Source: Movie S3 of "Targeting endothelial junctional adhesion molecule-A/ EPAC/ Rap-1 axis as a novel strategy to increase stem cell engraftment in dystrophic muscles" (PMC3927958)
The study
The authors ask how mesoangioblasts (MABs, vessel-associated myogenic stem cells given through the artery) interact with the vessel lining, and what the endothelial junction protein JAM-A does in this. They use mice and cultured endothelial layers.

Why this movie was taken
It is live imaging of adult mouse MABs (C57-GFP) added to a layer of JAM-A-null mouse lung endothelial cells grown on a collagen matrix. The endothelial cells express PECAM-1-GFP, which marks cell-cell junctions (white). MABs are shown in pseudo-colours that code focal depth, from red (top, on the endothelium) to blue (bottom, in the collagen). Spinning disk confocal stacks, planes 2 µm apart over 26 µm, were taken every 10 min for up to 5 h; the printed clock, read as minutes, runs from 00 to 290. Single panel, with no wild-type control in this file. No scale bar is visible in the frames supplied.

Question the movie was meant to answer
Where is a MAB relative to the endothelial layer and its junctions over time, and what do the junctions near it look like?

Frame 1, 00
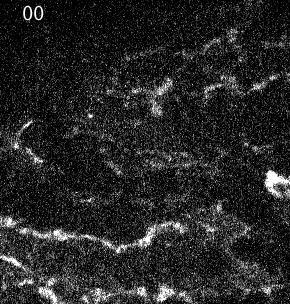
The lung endothelial cells form a single sheet on collagen, a stand-in for the vessel wall that a mesoangioblast must cross to reach muscle. PECAM-1 molecules on neighbouring cells bind each other and gather at contacts, so PECAM-1-GFP outlines the cell borders. In other work, JAM-A also sits at these contacts, where it supports tight junctions and signals to the small GTPases that tune junction tension. These cells lack JAM-A, so the experiment asks whether an arriving MAB stays on the sheet or passes into the matrix, and what the borders near it do. Leukocytes can cross between endothelial cells or through one; which route a MAB would use is open.

At clock 00 no depth-coded MAB is evident, so crossing has not been seen to begin. The endothelium holds one long, wavy, nearly continuous border, while other borders appear as short segments and faint stretches. These breaks may reflect loose junctions without JAM-A, but uneven reporter expression, weak signal or borders outside the focal planes could also produce them, and there is no wild-type layer for comparison. A compact, very bright ring at the edge of the field is possibly a rounded cell or a PECAM-1-rich fold; its identity is unclear.

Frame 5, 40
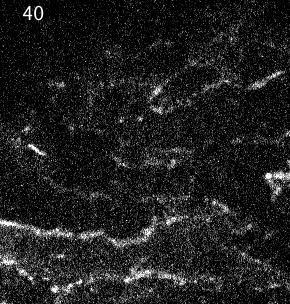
The endothelial cells are remodelling their contacts while the sheet stays joined, and still no depth-coded MAB is visible, so this is the layer's own behaviour with no MAB in view. The long border keeps its overall course with only local bends. The next border, on the far side of the cell beneath it, advances steadily toward it and changes from bright clumps into a smoother arc, as if that cell is narrowing or its neighbour is spreading. Actomyosin tension and lamellipodia probably drive this, since endothelial cells slide their contacts as they push and pull on one another over tens of minutes.

Elsewhere, one arm of an angled contact progressively shortens and fades while its partner stays bright, suggesting local PECAM-1 loss, or a tilt out of focus. The bright ring opens into a dimmer, branched shape, which favours a PECAM-1-rich membrane fold over a stable rounded cell, though it is cut off by the field edge. In a companion movie of the same study, borders in a wild-type layer keep almost the same pattern for 300 min while borders in a JAM-A-null layer rearrange continuously. JAM-A loss is therefore a plausible contributor to the mobility here, but that is one field per genotype and this movie has no control of its own.

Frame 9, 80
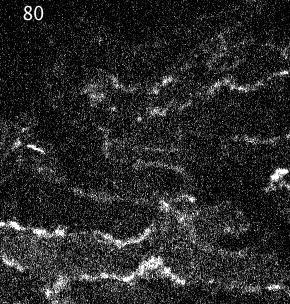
The endothelial cells are now redistributing PECAM-1 unevenly, weakening one contact while building up others, still with no depth-coded MAB in view. The long border loses its continuation beyond the upward bend within about 20 min, then thins on the other side of the dip and becomes beaded. Angled, branching contacts brighten just past the lost stretch, so the junction has probably been re-routed as neighbours shifted, though a local gap or a tilt out of focus is possible. PECAM-1 loss alone does not show that the cells have separated.

The facing border keeps pushing at one point, beside the dip and below the upward bend, where the cell between the two borders becomes narrowest by 80. Its line there widens into a diffuse patch and then sharpens into a peak. That sequence suggests a lamellipodium sliding over its neighbour and forming a fresh adhesive overlap. In other endothelium such junction-associated lamellipodia appear where adhesion is weak and lay down new VE-cadherin contacts (PMC7815704); that PECAM-1 joins them here is my guess. Farther away, separate segments join into one continuous border, so this JAM-A-null layer can still assemble PECAM-1-rich contacts.

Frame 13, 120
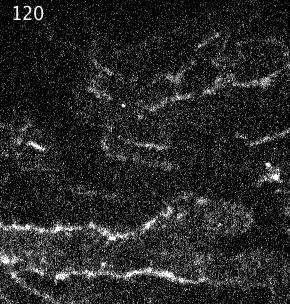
The endothelial cells are relaxing one protrusive contact and repairing a weakened one, with still no depth-coded MAB in view. The peak on the facing border keeps its point for about 10 min, then broadens as it sinks step by step into a shallow arc. The dip in the long border flattens too, so the cell between the two borders becomes wider again by about half at its narrowest place. The neighbour's probable lamellipodium has therefore retracted or been pushed back, and its advance was a temporary swing.

On the long border, PECAM-1 refills the thinned stretch gradually: breaks persist until about 110 and the line is nearly continuous by 120, when it also extends up the slope to the branching contacts. The earlier loss was thus transient, favouring reversible PECAM-1 redistribution or a focus change over lasting separation. In another part of the sheet, fragments also merge into one long border.

The cell between the two borders carries more diffuse PECAM-1-GFP than the cell across the long border, which supports uneven reporter expression as one reason for faint junctions. A diffuse oval patch beside the rejoined end is possibly overlapping endothelial membrane; nothing identifies it as a MAB.

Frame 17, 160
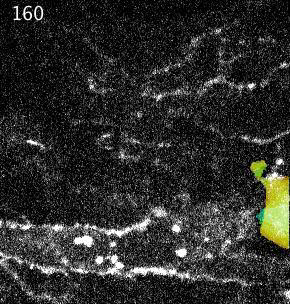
A MAB now moves into the imaged area, led by protrusions that reach deeper than its body. Small mid-depth and deeper patches appear at the field edge first. Two arms then extend from a higher body, the one nearer the long border reaching deepest. In the last 10 min the body advances while that arm shortens to a stub and the other becomes a shallower knob. The MAB is probably probing the endothelium and matrix with actin-driven protrusions. Because the sheet's own depth is not coded, a deep tip does not prove crossing, and most of the visible body remains high.

One arm emerges beside a PECAM-1-rich cluster that was already there, possibly a preferred contact site. No border visibly opens at the MAB, though few are resolved there.

Bright puncta accumulate in the cell between the two borders, beginning before the MAB body arrives. They may be vesicles of internalised PECAM-1-GFP, or GFP-bearing debris.

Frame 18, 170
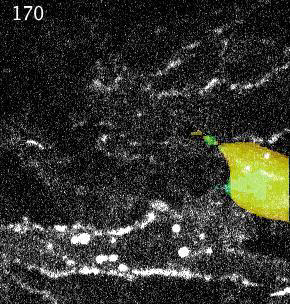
The MAB is crawling over the endothelium, its body still mostly in the high planes. In 10 min the body moves well forward and tapers into the arm that began beside the PECAM-1-rich cluster. That arm now dips to mid-depth, then ends in a shallower tip, so it probably follows or probes the surface rather than anchoring in the collagen. The deeper stub keeps pace at the front, with a faint extension ahead of it.

A deeper-coded zone inside the body outline runs back from this stub. I should therefore qualify the earlier note: the deep arm may have been overrun by the body rather than simply retracted. It could be a foot pressing into the sheet or between its cells, but crossing is not shown.

The MAB's flank now meets a nearby curved border, whose PECAM-1 becomes fainter and fragmented there. The cells may be remodelling this contact, though tilt or masking by the MAB's signal is possible. The long border, not touched by the MAB, persists.

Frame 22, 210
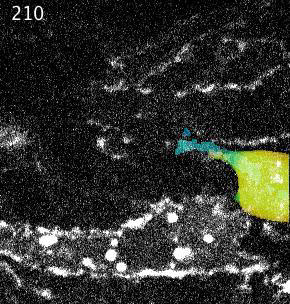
The MAB has stopped advancing and is probing from a nearly stationary body, sending one arm much deeper than before. Its front edge draws back slightly and becomes concave between two protrusive corners. At 180 the body and arm read deeper together while the endothelial signal dims, and both reverse by 190, so this swing is probably a focus shift and not a step into the sheet.

The stub nearer the long border flattens, then a deep patch appears beside it at 200 and is gone by 210. The other arm is short and shallow at 190 and 200, until a separate deep patch appears ahead of it; by 210 a long, forked deep process joins the body there. Actin-driven protrusions probably grow and retract until one finds adhesive support, perhaps in collagen. The deep position makes penetration beneath the endothelium plausible, but the sheet's depth is uncoded and the body remains mostly high.

The neighbouring curved border now shows a more continuous PECAM-1 line, and the deep arm extends from beside its visible end. This weakens my earlier suggestion of local junction loss: masking or tilt may have fragmented it. An arm following or entering this junction is possible, but no gap is resolved.

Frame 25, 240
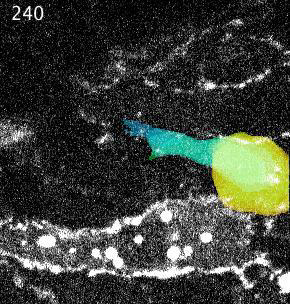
The MAB is putting its effort into one deep process and now occupies two levels, a rounded high part and a lower arm. The arm thickens and lengthens steadily, and its tip becomes the deepest part. The small deep patch beside the other corner is gone by 230, so the competing protrusion has been abandoned. Deeper signal, continuous with the arm, spreads under the high body: it underlies about 15% of the visible high part at 210 and about half from 220 on, while the high signal above it stays as strong. The cell is thus extending downward without yet leaving the upper planes. Actomyosin contraction is probably rounding the upper part while adhesions hold the arm and cytoplasm flows into it. This resembles diapedesis in leukocytes and strengthens the case for crossing, but in a companion movie a MAB on wild-type cells also lowers a process and then withdraws it, so a low arm alone is not proof.

The body advances by 220, pauses, then advances again by 240, overlapping the curved border. PECAM-1 remains as a line across its flank, bowed by 240, close to where the arm passes below. This fits passage beside or through that junction, with the contact being bent rather than dismantled, but no pore is resolved.

In the endothelial cell with the puncta, diffuse GFP rises by more than a third while the cell across the long border hardly changes, so its reporter or internal membrane load is increasing.

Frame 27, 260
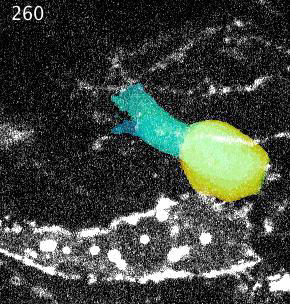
The MAB is pulling its body toward an arm that seems anchored, while its deeper part grows. The body's front and its now-visible rear both advance, while the far end of the arm gains little, so the gap between them shortens. The arm first narrows and loses its side spur. It then widens and forks, with the deepest tip on one side and a broader, somewhat shallower branch turned toward a meeting of faint borders. Adhesion at the arm and actomyosin contraction behind probably drive this, and the fork shows that the deep process can still branch and re-steer.

Deeper signal now underlies about 60% of the upper body, leaving a thinner rim that is high only. The high signal persists over this zone, so the body is spanning several levels and has not left the upper planes. What grows is the part with no high signal above it, chiefly the arm, from about 30% to 40% of the cell's outline. This supports progressive passage of the front, but crossing is unfinished because most of the body is still present high up.

PECAM-1 straightens into a continuous line across the body and joins the border behind it. The MAB thus spans this junction without a resolved gap, even though the endothelium lacks JAM-A.

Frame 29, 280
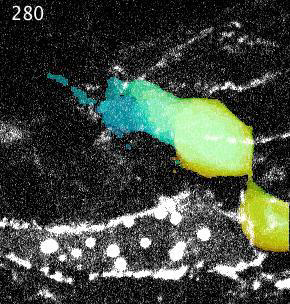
The leading MAB is spreading a broad deep front and moving its body forward over it, while a second high body, probably another MAB, comes up behind it. The deepest branch of the fork lengthens first. By 280 its tip has spread into a wide, ragged deep pad that fills the fork, and a thin, broken process reaches well ahead, slightly shallower than the pad. This suggests actin-driven probing and spreading, perhaps along collagen fibres. The body follows, and deeper signal comes to underlie about three quarters of its upper part, so the high-only rim thins. The area with high signal does not shrink, however, and mid-depth signal also extends into the arm's base. The cell is therefore stretching forward and downward, not sinking as a whole.

The PECAM-1 line stays in place as the body slides past, becoming fainter and patchier beneath or above it; masking could explain that, and no gap is resolved.

The MAB's rear is drawn to a point, joined at 280 by a thin strand to the second body, which overlaps a nearby border. The strand may be cell-cell contact or a retraction fibre; a lagging part of the same cell is less likely but not excluded.

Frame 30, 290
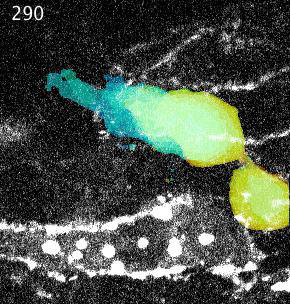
The MAB is turning its thin probe into a main leading process while its body moves up behind. The broken process becomes thick, continuous and forked at its tip within 10 min but barely reaches farther, so cytoplasm and actin are probably filling a track already laid, perhaps along collagen. The deepest pad shrinks as somewhat shallower signal moves over it, so the pad was a transient spread rather than a fixed anchor. The rear advances too and keeps a high rim. The upper part is no smaller than at 260, even though deeper signal underlies nearly 80% of it. The movie therefore ends with a well-extended deep front and a body still spanning the levels; passage is under way and unfinished, and the uncoded depth of the sheet leaves crossing strongly suggested rather than proven.

PECAM-1 remains as a line at the rear, in nearly the same place, with no gap resolved.

The second body rounds up and closes in as the link shortens and widens, which suggests it is being pulled or is following. Along its flank, the PECAM-1 border is reduced to a patch, while a faint line appears below where it lay, so that contact may have shifted or been unmasked.

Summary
Endothelial cells hold the sheet together through contacts that they continually reshape, and a MAB must push past them to reach collagen. Until about 120 min, with no MAB visible, JAM-A-null cells moved, thinned and refilled their PECAM-1 borders, with separate fragments merging into longer lines. From 130 to 160 a MAB entered with protrusions deeper than its body, and by 170 it was crawling while still mostly high. It paused around 210, probing with short-lived deep processes. One became a thick arm by 240, forked by 260, and the body moved toward it as deeper signal spread beneath its upper part, from about 15% of it at 210 to nearly 80% at 290. The upper part itself did not shrink. By 290 the front had spread deep and a forked leading process had thickened, while the rear kept a high rim. Protrusion, adhesion and rear contraction probably drove this, as in leukocyte diapedesis. A second body, probably another MAB, followed, joined to the first by a narrow link.

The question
Partly answered. The MAB starts mostly high (160–170), extends a deep arm while its body stays high (210–240), and ends with a deep front and a body spanning high to deep levels (260–290). This strongly suggests passage in progress, but the sheet's depth is not coded and the upper body never leaves the high planes, so complete crossing is not shown. The arm arises beside a PECAM-1 border, and a line persists across the body at 260 and near its rear at 290, favouring passage beside or through that junction. No gap is resolved, and a route through a cell is not excluded; MAB and borders both carry GFP, so fine detail where they overlap is uncertain.

This file cannot judge JAM-A's effect, but companion movies of the study help. In side views, a MAB on JAM-A-null cells sends a thin low sheet out beneath its round body and then flattens at or below the endothelium, a sequence like the one here. On wild-type cells the MABs stay round and above the layer for 380 min, though one lowers a process and withdraws it. Wild-type borders also keep their pattern far better than null ones. These are single fields, so they support a barrier role for JAM-A without measuring it.

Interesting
First, large bright puncta build up in the endothelial cell between the two long borders, starting at 130–140, before the MAB body arrives, and growing to 290. Diffuse GFP in that cell more than doubles between 130 and 260, while the cell across the long border changes little; other borders brighten only modestly. Internalised PECAM-1-GFP, reporter aggregates from rising expression, or debris could explain the puncta. Accumulation is clear; identity is uncertain. Surface-labelled PECAM-1 antibody uptake, endosome and lysosome markers, and MAB-free controls would test this.

Second, the PECAM-1 line stays nearly in place while the MAB slides past (260–290), so the contact may flex or reseal around the cell rather than being dismantled. I am moderately sure of its persistence, but not of the mechanism. High-resolution side views with VE-cadherin and a separately coloured MAB would show whether a pore encircles it.

Third, the second body closes in on the first MAB's rear as their link shortens (280–290). MABs may follow or pull one another along a shared path. Confidence is low from one example; differently coloured MABs, laser cutting of the link and arrival statistics would test it.

